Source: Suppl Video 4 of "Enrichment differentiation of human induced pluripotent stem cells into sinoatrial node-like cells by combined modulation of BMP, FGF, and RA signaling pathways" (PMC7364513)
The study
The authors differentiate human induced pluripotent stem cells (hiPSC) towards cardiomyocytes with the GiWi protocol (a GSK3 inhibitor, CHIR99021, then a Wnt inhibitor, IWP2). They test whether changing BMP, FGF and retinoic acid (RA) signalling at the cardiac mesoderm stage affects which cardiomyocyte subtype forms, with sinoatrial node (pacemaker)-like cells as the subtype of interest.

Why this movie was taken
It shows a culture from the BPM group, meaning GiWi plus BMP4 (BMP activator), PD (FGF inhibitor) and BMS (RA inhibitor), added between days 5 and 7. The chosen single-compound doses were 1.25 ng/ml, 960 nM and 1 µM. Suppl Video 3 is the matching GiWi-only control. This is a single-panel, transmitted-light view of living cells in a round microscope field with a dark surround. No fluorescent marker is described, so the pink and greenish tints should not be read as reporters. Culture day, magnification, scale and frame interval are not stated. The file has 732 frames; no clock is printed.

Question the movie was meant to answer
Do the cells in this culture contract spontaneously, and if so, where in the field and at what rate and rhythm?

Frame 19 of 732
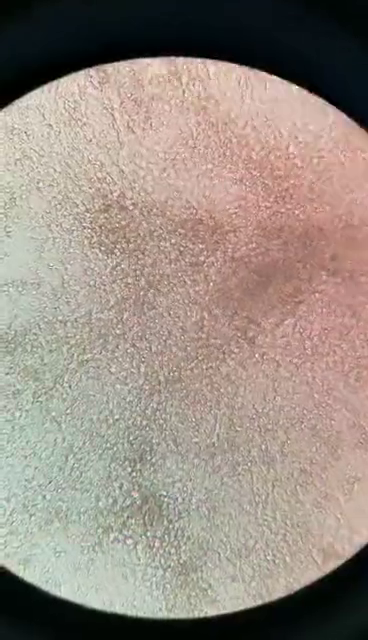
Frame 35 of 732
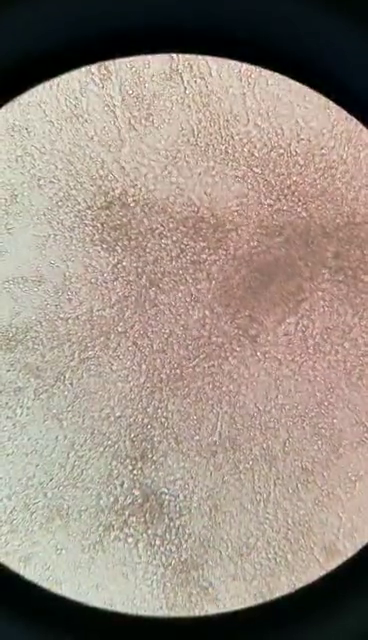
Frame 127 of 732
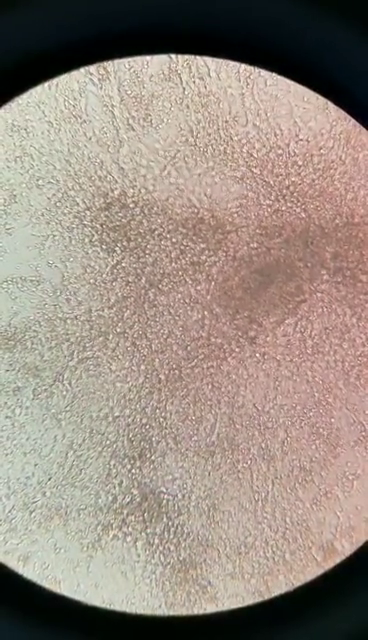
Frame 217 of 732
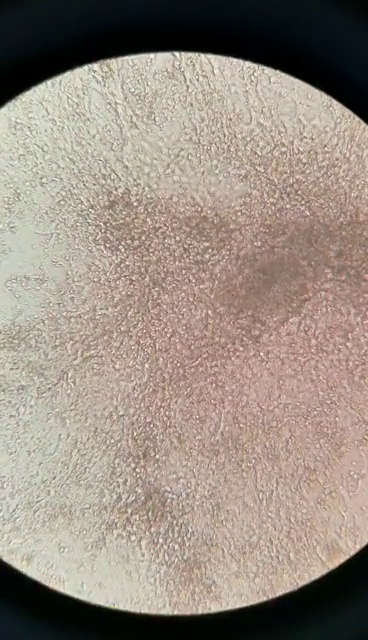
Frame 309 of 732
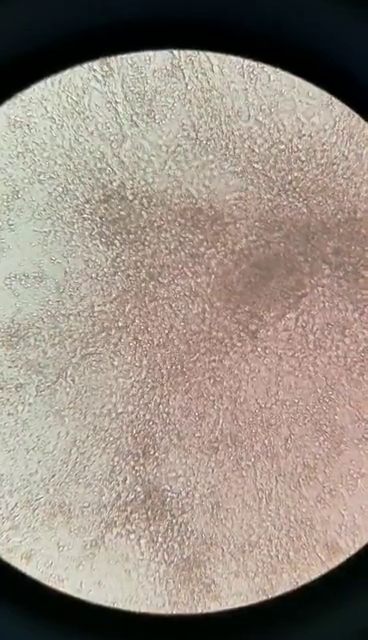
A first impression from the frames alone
Very regular, uninterrupted beating that could reflect re-entry as well as a pacemaker. Seen: about 90 contractions, one per 8.1 frames, with no skipped beat, no strong-weak alternation and interval variation within about 3%, which is near the timing limit. Established: spontaneous pacemakers usually show some beat-to-beat variability, while a wave circulating around a stable path in a cardiac cell sheet can also drive fast, very even beating. Inference: if the file plays in real time at 30 frames per second, about 3.7 beats per second is fast enough for re-entry to be a serious alternative to nodal-like pacing. The near-simultaneous motion shows no circulating wave, but a circuit could lie outside the field. This matters because a re-entrant rate would say little about subtype, the question the movie serves.

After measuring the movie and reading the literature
Heart-cell movie beats faster than its plot
In the single movie of treated heart cells, the sheet beats about 90 times almost like a clock and, if the file plays at 30 frames per second, at about 222 beats per minute, faster than all 13 untreated-by-blocker BPM values plotted in the paper; a pacemaker focus, a speeded-up file or a circulating electrical wave could each explain it.

What could not be tested comes first: the true capture rate, the scale, the electrical activity, and everything outside the field. The cause of this rhythm is therefore open.

What the cells do is clear. In the one BPM movie, the tissue contracts as a single sheet: 88 of 88 tracked beats are present, about 90 in the file, at 8.11 frames each, with no strong-weak alternation. The long-run rate hardly wanders. With one simple estimator applied to both movies, timing scatter stays at 0.05-0.08 beat from one to ten beats here, while in the GiWi control it grows from 0.13 to 0.65, partly because the control slows; thinning the control's frames does not change this. Underlying interval variation is probably near 1%, but independent beat-by-beat jitter up to about 6% is not excluded. None of the three other movies shows such a rhythm.

The reader's interpretation is only partly supported. Evenness says little: ordinary stem-cell clusters average 2-3% variation. The rate says more. At 30 frames per second the control gives 65 beats per minute, as plotted; the BPM movie gives 222, above 13 of 13 plotted BPM values without blocker. Put without a clock, the movies differ 3.4-fold and the plot 2-fold. So either this file plays at another speed than the control's, or this dish is far from the group it is called representative of. A 1.75-fold speed error would reconcile them, and contraction width differs by the same factor, but fast beating also shortens contraction.

If the speed is real, re-entry must be considered. The nearest paper, PMC10850789, recorded 220 per minute in human closed-loop sheets, and rat monolayers above 3 Hz were judged re-entrant after mapping. BPM lowers CX43 and SCN5A message; slower conduction from that is inference.

A new test went against re-entry. Delays of half a frame injected across the field were recovered, yet the real sheet has a net delay under 0.1 frame and no rotor signature, 0.08 against 1.00. A slow wave crossing a field of a millimetre or more should show. Mechanical pulling could hide it, and my injections did not model that, so an outside circuit survives at about 22%, down from my earlier third. A fast focal pacemaker is the best reading at about 52%, and a playback error about 24%.

The HCN block data support pacemaking in the authors' group, but those cultures started near 120, not 222. I opened Figs 4-6 and Suppl Figs 1-4; none shows regularity or mapping. What remains new is small: one movie that disagrees with its own plot.

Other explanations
1. File plays about 1.75 times too fast (about 24%). FOR: reconciles movie and Fig. 6A; contraction lasts 4.1 frames here and 7.2 in the control, a 1.76-fold difference. AGAINST: file length nearly equals that of the control, whose rate fits 30 fps; contraction shortens at fast rates anyway, so the width is not a clock. My flicker test of frame rate gave nothing. 
2. Re-entry with its path outside the field (about 22%, lowered from one third after). FOR: published re-entrant rates overlap: 220 +/- 74/min in closed-loop hiPSC sheets, 2.4-3.9 Hz in rings, 312 ms rotors in hESC atrial sheets, 255 ms in rat monolayers. BPM lowers CX43 and SCN5A mRNA, which could slow conduction (inference). AGAINST: net delay across the field under 0.1 frame (about 3 ms at 30 fps), although a 0.5-frame delay would have been recovered; rotor coherence 0.08. At the roughly 2-4 cm/s reported for re-entrant human sheets and rings, a field of a millimetre or more should show about a frame of delay (inference; scale unknown). Not excluded, because mechanical pulling can synchronise motion and my injections did not model that. Evenness does not discriminate.
3. Shake, looping or sampling alias (about 2%): against it are quiet rows, no repeats, and implausible alias rates.

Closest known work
All opened at keyword passages, not in full. Nearest: PMC10850789, hiPSC closed-loop sheets with travelling waves at 220/min versus 32/min without; same rate range, but an engineered loop and recorded waves. 
PMC4452796: rat monolayers, spontaneous re-entry with stable 255 ms period, video rates over 3 Hz taken as re-entry; same reasoning, different species, with calcium maps. 
PMC7070090: hiPSC rings, re-entry at 2-4 Hz; 3D ring. 
PMC5509676: hESC atrial sheets, focal 78/min versus 312 ms rotors; rotors induced. 
PMC6773847: cluster interval CV 3.0%/2.0%; shows even beating is ordinary. 
PMC5644063: regular nodal-like hiPSC clusters at 70-90/min; slower. 
PMC8996538: tests the BPM protocol side by side by qPCR, flow cytometry and patch clamp; no sheet mapping in the passages read.
Left as new: only that this paper's BPM movie does not match its own plotted BPM rates at the control's playback speed.

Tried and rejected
Mains flicker as a frame-rate clock: no usable line. Contraction width as a clock: ambiguous. Wave direction from the contraction edge: edge-to-centre pattern, plane R2 0.08, probably mechanical; template lags show no net slope. Raw interval CV: dominated by timing error, though an independent jitter up to about 6% is not excluded. Fixed sampling-phase bias explains 12% of fast scatter. A weak 0.0735 line, about 50 times below the beat, is unexplained. My first statement that the control was measured the same way was loose; it was redone with one estimator.

